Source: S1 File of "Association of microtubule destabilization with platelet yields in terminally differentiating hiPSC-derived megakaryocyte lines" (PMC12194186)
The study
The authors use imMKCLs, expandable megakaryocyte lines made from human induced pluripotent stem cells. Doxycycline-dependent c-MYC, BMI1 and BCL-XL keep them growing; removing doxycycline starts a six-day terminal differentiation. The authors film single cells and screen chemicals for effects on platelet formation.

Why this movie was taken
It is part of the single-cell description of imMKCLs under static (non-shaking) culture; no test compound is mentioned. Cells were differentiated in bulk to day 3, stained with the membrane dye DiD (shown red), and plated sparsely in 200 x 200 x 100 µm microwells; wells with more than one imMKCL were excluded from analysis. Confocal imaging, 20x lens, began on day 3.5; Z-stacks were collapsed. Single panel, 359 frames. Frame interval is not stated and no clock is printed. The white bar is unlabelled; it is probably 50 µm, as in the related figure. Autofocus failed at some timepoints in this dataset.

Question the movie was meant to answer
How does one maturing imMKCL behave over time, and does it release platelet-sized particles, and if so when and how many?

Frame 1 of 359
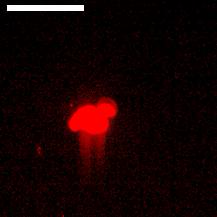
A single human megakaryocyte is partway through the switch from growing to making platelets. Without doxycycline, imMKCLs lose the c-MYC, BMI1 and BCL-XL transgenes that drove proliferation and survival, so they can mature but also become more prone to death. In megakaryocytes generally, maturation brings polyploidy, granules and an internal demarcation membrane system, a reserve of surface for platelets. Microtubules and actomyosin then reshape that membrane into proplatelets that break into platelet-sized pieces. Shear and turbulence promote release, so this static well asks what one cell does without them, and whether its particles come from orderly shedding or from fragmentation.

At about day 3.5 the cell is still largely one compact mass, roughly 25-30 µm across if the bar is 50 µm, but it is not a simple sphere: a rounded lobe of about 12 µm bulges from one side and a smaller one from the opposite side. These are probably blebs or broad protrusions pushed out by cortical contraction, though an attached second small cell cannot be excluded. DiD is saturated, hiding internal membranes. No thin, beaded proplatelet is evident; the straight, faint bands beside the cell look like an imaging smear. The few dim specks nearby could be earlier debris, so they are a baseline, not evidence of release.

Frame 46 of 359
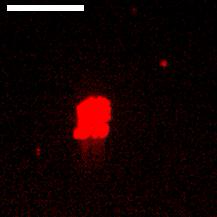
The megakaryocyte is repeatedly remodelling its cortex without yet committing to stable proplatelets. It rounds up with one lobe, stretches into a lumpy form with a bulb on a narrow neck, gathers in, extends a knobby arm roughly 15-20 µm long, then draws back into the compact, scalloped mass seen now. Actomyosin contraction probably drives the lobes, with microtubules perhaps helping extend the arm and the membrane reserve supplying surface. The arm is about 8 µm thick, broader than a typical proplatelet shaft, and its return argues against irreversible breakup, although early apoptotic blebbing is not excluded. The changing number and placement of lobes makes an attached second cell less likely, but saturation and rolling of the cell keep it possible.

Bright particles of about 3-5 µm, near platelet size, now drift around the cell. Their number rises to about three, then falls to one or two, and no pinching-off is visible, so shedding is possible but unproven. The faint speck that never moves is probably debris.

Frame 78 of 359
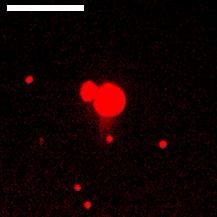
The megakaryocyte passes through another cycle of cortical remodelling, then relaxes into a smoother, rounder state while free particles become more numerous. It becomes most irregular midway, with small knobs and a chain of bulbs at one end. It then draws these in, leaving a body about 21 µm across and a lobe of about 12 µm joined at a narrow waist. Contractility has probably evened out across the main cortex, letting tension round it. The lobe is far larger than a platelet and matches the starting one, so I would give an attached second cell more weight than before; a persistent large bleb fits too.

Particles fluctuate at first, then rise from about two to five, each roughly 4-5 µm. This strengthens the case for shedding, perhaps from the small knobs, but no pinching-off is caught, and drift into view or loosening of adherent debris could contribute. Without thin, beaded shafts, classical proplatelet release remains unsupported, and the intact body argues against wholesale fragmentation.

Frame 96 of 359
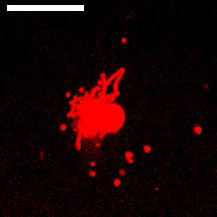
The megakaryocyte has switched abruptly from holding a rounded shape to throwing out thin processes, the first proplatelet-like structures here. The main body stays smooth and about 21-22 µm across for most of the interval, while the smaller lobe beside it turns patchy and knobby. The main body then pushes out a broad bulge of its own, about 15 µm wide, from the flank next to that lobe. The bulge ruffles within two frames and, a frame later, bears branching and looped strands about 2-3 µm thick, which soon reach up to 20 µm, some with swellings. The opposite flank remains smooth, so the outgrowth is polarised.

Such rapid gain of surface suggests that stored demarcation membrane is being everted, with microtubule sliding probably elongating the shafts as actomyosin restraint relaxes. Earlier I called classical proplatelet release unsupported; proplatelet formation is now well supported, though beaded apoptotic protrusions can look similar. The smaller lobe stays distinct beside the bulge as the strands first form and is then hidden among them. It is therefore probably not their source, and a separate object becomes more likely.

Free particles rise from about five to ten or more, some beside the new processes. Local release is therefore likely, but no shaft is seen severing, and several particles predate the outgrowth.

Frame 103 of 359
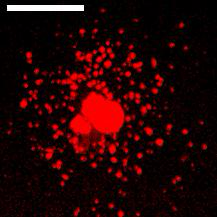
The megakaryocyte releases platelet-sized particles in one short burst. Within one frame, its processes fan into more branches as particles multiply beside them. One frame later the particles exceed about 100 while a looped strand remains, and then the strands give way to clumps, short chains and separate pieces in the same place. No single cut is resolved, but this sequence strongly supports fragmentation of the processes. The count then levels off at very roughly 150-200 and the cloud spreads, without imposed shaking.

Most particles are about 2-4 µm; paired or elongated ones could be preplatelet-like intermediates or overlaps in the projection. Microtubule-driven elongation followed by membrane scission probably underlies the burst, although rupture-type or apoptotic fragmentation could also be this fast.

A body about 23 µm wide and nearly 30 µm long survives. It still bulges where the processes arose and is no smaller in outline than before the outgrowth, so the whole mass did not disintegrate. The lobe of about 13 µm re-emerges at its former size and briefly shows a clear gap from the body. This further favours a separate object, either a detached remnant or a second cell.

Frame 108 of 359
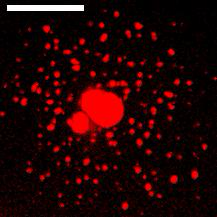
The megakaryocyte's burst is over, and the released particles now scatter while the cell body stays quiet. No new strands grow out, and visible particles fall from about 150-200 to very roughly 120-150 as crowded clumps beside the cell loosen. Their positions reshuffle in every frame, so most are untethered and probably carried by Brownian motion and weak convection. The lower count probably reflects particles leaving the field or focal range, though fusion or lysis is possible. Most are now discrete, about 2-4 µm; some pairs and a short chain remain beside the body, so late division of preplatelet-like pieces is possible but unseen.

The main body, about 23 µm wide and longer toward its remaining bulge, looks knobby once as particles crowd against it, then smooths. It shows no shrinkage and does not fragment, suggesting that it has spent its releasable membrane or restored cortical tension. The gap beside the 13 µm lobe recurs rather than being a single brief view, further favouring a separate remnant or second cell, although a thin bridge could be hidden.

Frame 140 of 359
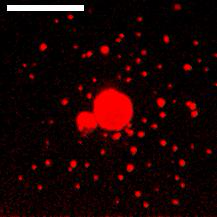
The megakaryocyte has made one main burst and has not repeated it. It sends out no new shafts, and the main body takes in its remaining bulge and rounds into a near-sphere about 25-27 µm across. It therefore looks wider than the 21-22 µm it measured just before outgrowth, despite the material released. Swelling with water or flattening against the floor could explain this, and the collapsed view cannot tell them apart. Small knobs and a brief fringe of fine specks appear at its edge, but they are minor blebbing or touching particles at most. Cortical tension probably now dominates, with the remaining membrane no longer being drawn into processes.

Visible particles decline gradually from about 120-150 to roughly 60-75, and most are now single. The field spans about 140 µm of a 200 µm well, so dispersal out of view probably explains much of the loss; clearance or lysis is unproven. This count therefore no longer measures yield.

The 13 µm lobe turns patchy and knobby midway, separates visibly, then touches the body again. Its texture suggests a vacuolated remnant or a clump of unreleased pieces, and its persistence nearby suggests adhesion or a hidden tether, although a degenerating second cell remains possible.

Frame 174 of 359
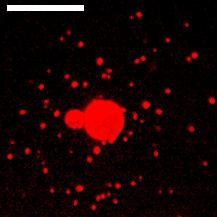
The megakaryocyte remains in its post-release quiet state: the main body keeps its near-spherical shape at about 25-28 µm and grows no new shafts. Two or three small knobs appear on its edge only at the end, on the side away from the lobe. They could be fresh blebs or particles resting against it, so they do not yet mark a second release.

The 13 µm lobe changes most. It stays patchy and knobby, with dark pockets and at times a gap from the body, then becomes smooth and round while shifting slightly around the body's flank. This recovery weakens my earlier idea of a clump of unreleased pieces and favours one membrane-bound remnant or small cell. It may have resealed or lost vacuoles, or simply rolled to show another face.

Visible particles drift down only slightly, to roughly 50-65. Most remain discrete and 2-4 µm, arguing against rapid wholesale lysis, although DiD cannot show whether they are functional platelets.

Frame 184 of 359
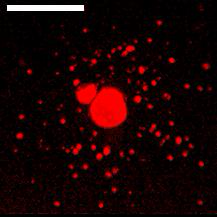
The megakaryocyte still grows no shafts, but a second, smaller rise in free particles begins around it. Visible particles go from about 50-65 to roughly 80-100. Many of the newcomers are faint specks of about 1-2 µm, first clustering beside the upper flank of the main body and then spreading outward. Their size and place suggest vesicles shed from the cortex by low-level blebbing, or fragments of older particles, rather than another proplatelet burst. A shift in the captured depth, or particles drifting back into range, could also raise the count, and no budding is caught.

The knobs seen on the body at the last note do not persist, so they were transient blebs or resting particles. The body stays rounded but narrows from about 26 to 24 µm as the specks appear, its first clear loss of outline since the burst. This fits material leaving the cortex, although loss of water or a change in flattening would look the same.

The 13 µm lobe turns patchy and cleft again, briefly carries a knob, and shifts around the body with a gap between them. Its smooth phase was therefore probably a different face or a reversible state rather than lasting resealing, and a separate remnant or second cell remains favoured.

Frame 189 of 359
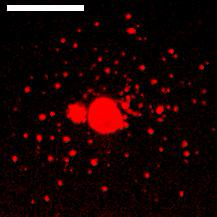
The megakaryocyte resumes proplatelet-like outgrowth, now from the main body that had stayed quiet since the burst. A short stub first rises near the lobe, becomes a curved strand about 2 µm thick and 10 µm long, and then appears hooked or looped. By the end, branched strands reach about 15 µm from the flank opposite the lobe, with knobs of 3-4 µm at their base. This corrects my suggestion that the body had spent its releasable membrane: some reserve remained, and microtubules are probably drawing it out again. The strands' changing position could reflect successive outgrowths or sweeping of one process as the cell rolls.

Fine specks cluster beside the new strands, so local shedding is likely, and those seen earlier may have been its first sign. No severing is visible, however, and the total stays near 80-100, unlike the first burst. Beaded apoptotic protrusions remain an alternative. The body is slightly smaller, about 22-24 µm, though rolling could contribute.

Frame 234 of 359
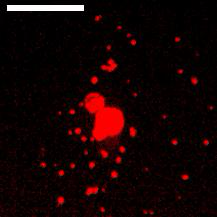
The megakaryocyte's second wave of outgrowth ends by releasing whole shafts that float free and then break down into smaller pieces. Branched strands on the body reach about 15-20 µm, and some appear to curve around the 13 µm object. A faint free strand and then a hairpin appear nearby. Soon a free rod about 20-28 µm long and 2-3 µm thick drifts clear while the body grows strands again. A second rod of about 20 µm follows, leaving a stub of about 8 µm. The cuts are not resolved, but detachment is now well supported. The first rod keeps its form for more than ten frames while it bends and straightens, suggesting surviving microtubule bundles.

That rod then shortens to about 16 µm among several compact particles, and a frame later only separate particles remain there. Division is the likeliest reading, as shed preplatelets undergo fission into platelets in mice (PMC7614665), although drift of the last piece out of view is possible. The second rod thickens into a lumpy piece of about 8-15 µm, at times V-shaped. Visible particles still fall to roughly 40-45 as the fine specks disappear, so losses from view outpace supply.

The body narrows to about 20-22 µm, consistent with spent material, and forms a blunt corner that swings partway around before settling, so the cell probably rolled. The 13 µm lobe turns smooth again and shifts around it, still favouring a separate object.

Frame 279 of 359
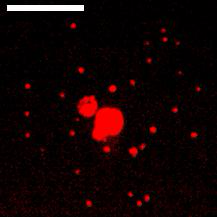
The megakaryocyte has stopped producing processes, and its cortex now seems inert rather than merely quiet. The main body stays about 20-22 µm across, and its blunt corner keeps the same shape and direction throughout. Earlier blebs were redrawn within a few frames, so this fixed outline suggests lost cortical dynamics, with the cell exhausted, adherent or dying. DiD cannot distinguish these, and no apoptotic breakup is visible.

The 13 µm lobe moves to the body's side and back while the body does not turn, and a gap reappears between them. Such independent motion further favours a separate object, perhaps loosely tethered. Its dark pockets and knobs come and go, consistent with a vacuolated remnant tumbling, though active blebbing is possible.

Free particles fall from about 40-45 to 25-30, with no new source. A few elongated pieces persist partway, but by the end most are single and rounded, about 3-5 µm. Late division or rounding of preplatelet-like pieces would fit, but dispersal out of view explains the loss equally well.

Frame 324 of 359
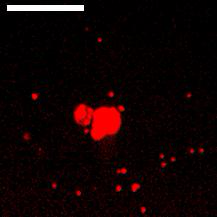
The megakaryocyte remains spent: it grows no shafts and sheds no visible new wave of particles. The main body keeps its size of about 20-22 µm and the same orientation. Its blunt corner sharpens slightly, then rounds again, so "inert" was a little strong, although this change is small enough to come from projection or focus. Exhaustion, adhesion or a slow death without breakup all still fit. A particle touching the far flank at the end is more likely resting there than budding.

The 13 µm object stays beside the body, with shifting dark pockets and a gap that opens and narrows. Small knobs at its lower edge come and go while particles pass close by, so blebbing and contact cannot be separated. Persistent patchiness favours a vacuolated, degenerating remnant or cell.

Free particles fall from about 25-30 to 17-21 and keep reshuffling. With no replenishment, dispersal out of view probably dominates, although lysis is possible; the survivors are mostly compact and about 3-4 µm.

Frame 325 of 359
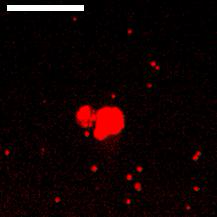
The megakaryocyte does nothing new in this single step: the main body keeps its 20-22 µm size and blunt corner, with no shaft or fresh cloud of particles. The body, the 13 µm object and the faint immobile specks all shift by the same roughly 2 µm, so this is stage drift rather than migration.

The particle touching the far flank is gone from that site without leaving a stalk, which supports resting contact over budding, although release cannot be strictly excluded. The 13 µm object still looks patchy, with small knobs lying between it and the body. These could be blebs, a bridge or trapped particles.

Free particles stay at about 17-20, and most take new positions, as expected for untethered particles. One just below the 13 µm object and one above the body seem to stay close to their sites, perhaps through weak adhesion or a tether too thin to see, if they are the same particles.

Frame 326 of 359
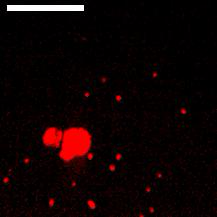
The megakaryocyte stays spent, with no new shafts or shedding. The body, the 13 µm object and a faint immobile speck all shift together by about 26 µm, so the view moved rather than the cell migrating. The body keeps its 20-22 µm size, orientation and blunt corner.

A continuous narrow gap now separates the 13 µm object from the body, and the knobs previously between them lie on the object's side, behind a dark cleft. This makes a bridge less likely and favours a separate, vacuolated or blebbing remnant or cell, although a hidden tether could remain.

A particle of about 4 µm now touches the body's flank away from that object; with no stalk, chance contact is more likely than budding. The two particles I thought might be adherent are gone from their sites relative to the cell, weakening that idea. The count stays near 17-18, but the view now samples a different part of the well, so it cannot measure gain or loss.

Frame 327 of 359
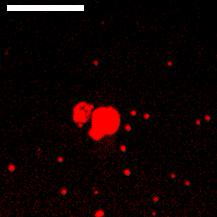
The megakaryocyte remains spent, with no new shaft or local burst. The main body, the neighbouring object and a faint immobile speck are displaced together by about 23 µm, so the view has moved again rather than the cell migrating. The body keeps its size, orientation and blunt corner.

The particle that touched its flank has gone from that site without a stalk, supporting chance contact over budding. The 13 µm object changes relative to the body: it shifts by about 2 µm, and its dark cleft facing the body gives way to central dark pockets, with one knob toward the body and another at its lower edge. It has probably rolled, bringing another vacuolated face into view, although blebbing is possible. The gap stays open below but narrows at the upper knob, so contact or a hidden tether there cannot be excluded.

About 18 particles remain in view, mostly rounded and 3-4 µm, but the moved view again prevents this count from measuring release or loss.

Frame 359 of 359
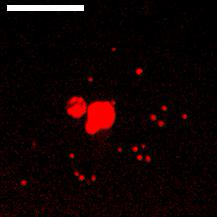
The megakaryocyte ends the recording spent but intact: it sends out no shafts and sheds no new cloud, and its main body holds its 20-22 µm size, blunt corner and orientation. Survival of the body makes complete fragmentation unlikely, but DiD cannot separate exhaustion from slow death. Small particles appear at different places on its flank, including a faint one at the end, probably resting or passing.

The 13 µm object alternates between knobby and smoother outlines, moves over the body's upper flank and back, and finishes round, cleft and separated by a narrow gap. A tumbling vacuolated remnant or second cell fits best, though reversible blebbing is possible.

About 15-20 particles remain visible, mostly single and 2-4 µm. Their changing positions and loose groups without shafts indicate untethered drifting. The near-steady count ends the earlier decline, perhaps because exchange across the field edges now balances. Release was thus episodic: one burst of roughly 150-200 visible particles, then a smaller wave shedding shafts. Platelet function remains untested here.

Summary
The imMKCL, freed from its doxycycline-driven growth program, turns stored membrane into platelet-sized particles in episodes. Cortical contraction probably reshapes it repeatedly until about frame 66, sending out and retracting broad arms while a few particles appear nearby; it then rounds up. Near frame 91 the main body pushes out a broad bulge, which by frame 94 bears branched shafts 2-3 µm thick. Microtubules probably elongate these shafts, with the demarcation membrane supplying surface; DiD shows neither directly. By frame 103 the shafts have given way to roughly 150-200 particles without imposed shaking.

The body survives and rounds to about 26 µm, wider than before outgrowth, while particles scatter. Near frame 184 fine specks gather and the body begins to narrow. It regrows shafts by frame 189, and between 189 and 234 whole rods detach; at least one apparently divides. Afterwards the body stays about 20-22 µm with a nearly fixed blunt corner, spent or slowly dying, and visible particles fall to 15-20 by frame 359. With no stated frame interval, these times cannot be converted to hours.

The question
The movie answers partly. The cell does release platelet-sized particles (mostly 2-4 µm), chiefly in one burst between frames 96 and 103, preceded by proplatelet-like shafts. A few particles were present earlier (frames 46-78), of unproven origin. A smaller wave sheds fine specks and then shafts between about frames 175 and 234, and none is seen afterwards.

The peak, very roughly 150-200 visible particles, is not a total yield: overlap hides some, and later decline probably reflects dispersal beyond the field. Individual cuts are unresolved, and DiD cannot distinguish functional platelets from apoptotic fragments. Both outgrowths arise on the main body, but the persistent 13 µm object still leaves it uncertain that everything came from one cell.

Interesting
1. The burst probably everts hidden membrane. About 175 spheres of 3 µm carry roughly 4,900 µm² of surface, against 1,500 µm² for a smooth 22 µm cell, yet the body afterwards looks wider, about 26 µm. Folded membrane can hide surface but not volume: those spheres would hold over 40% of that cell's volume. So blur must inflate particle size, or the body took up water or flattened. Confidence is moderate for hidden membrane and low for swelling. Unsaturated volumetric imaging with a demarcation-membrane marker would test both.

2. The cell pauses, then releases again in a different form: particles directly at first, free rods later. Cutting along the shaft may lag behind detachment in the second wave, since one rod lasts more than ten frames before apparently dividing. Preplatelet fission is a regulated step in mice (PMC7614665). Confidence is high for two episodes, moderate for rod division and low for the cause. Tubulin and myosin reporters, with collected rods followed, would help.

3. The 13 µm object stays beside the body, often separated by a gap, with changing dark pockets. It is already distinct before the burst and keeps its size through it, so it is not simply what the burst left behind. It could be an earlier detached fragment, or a second cell that complicates single-cell yield. Confidence is moderate that it is separate and low on identity. A live nuclear dye, annexin V and mixed-colour plating would distinguish these.

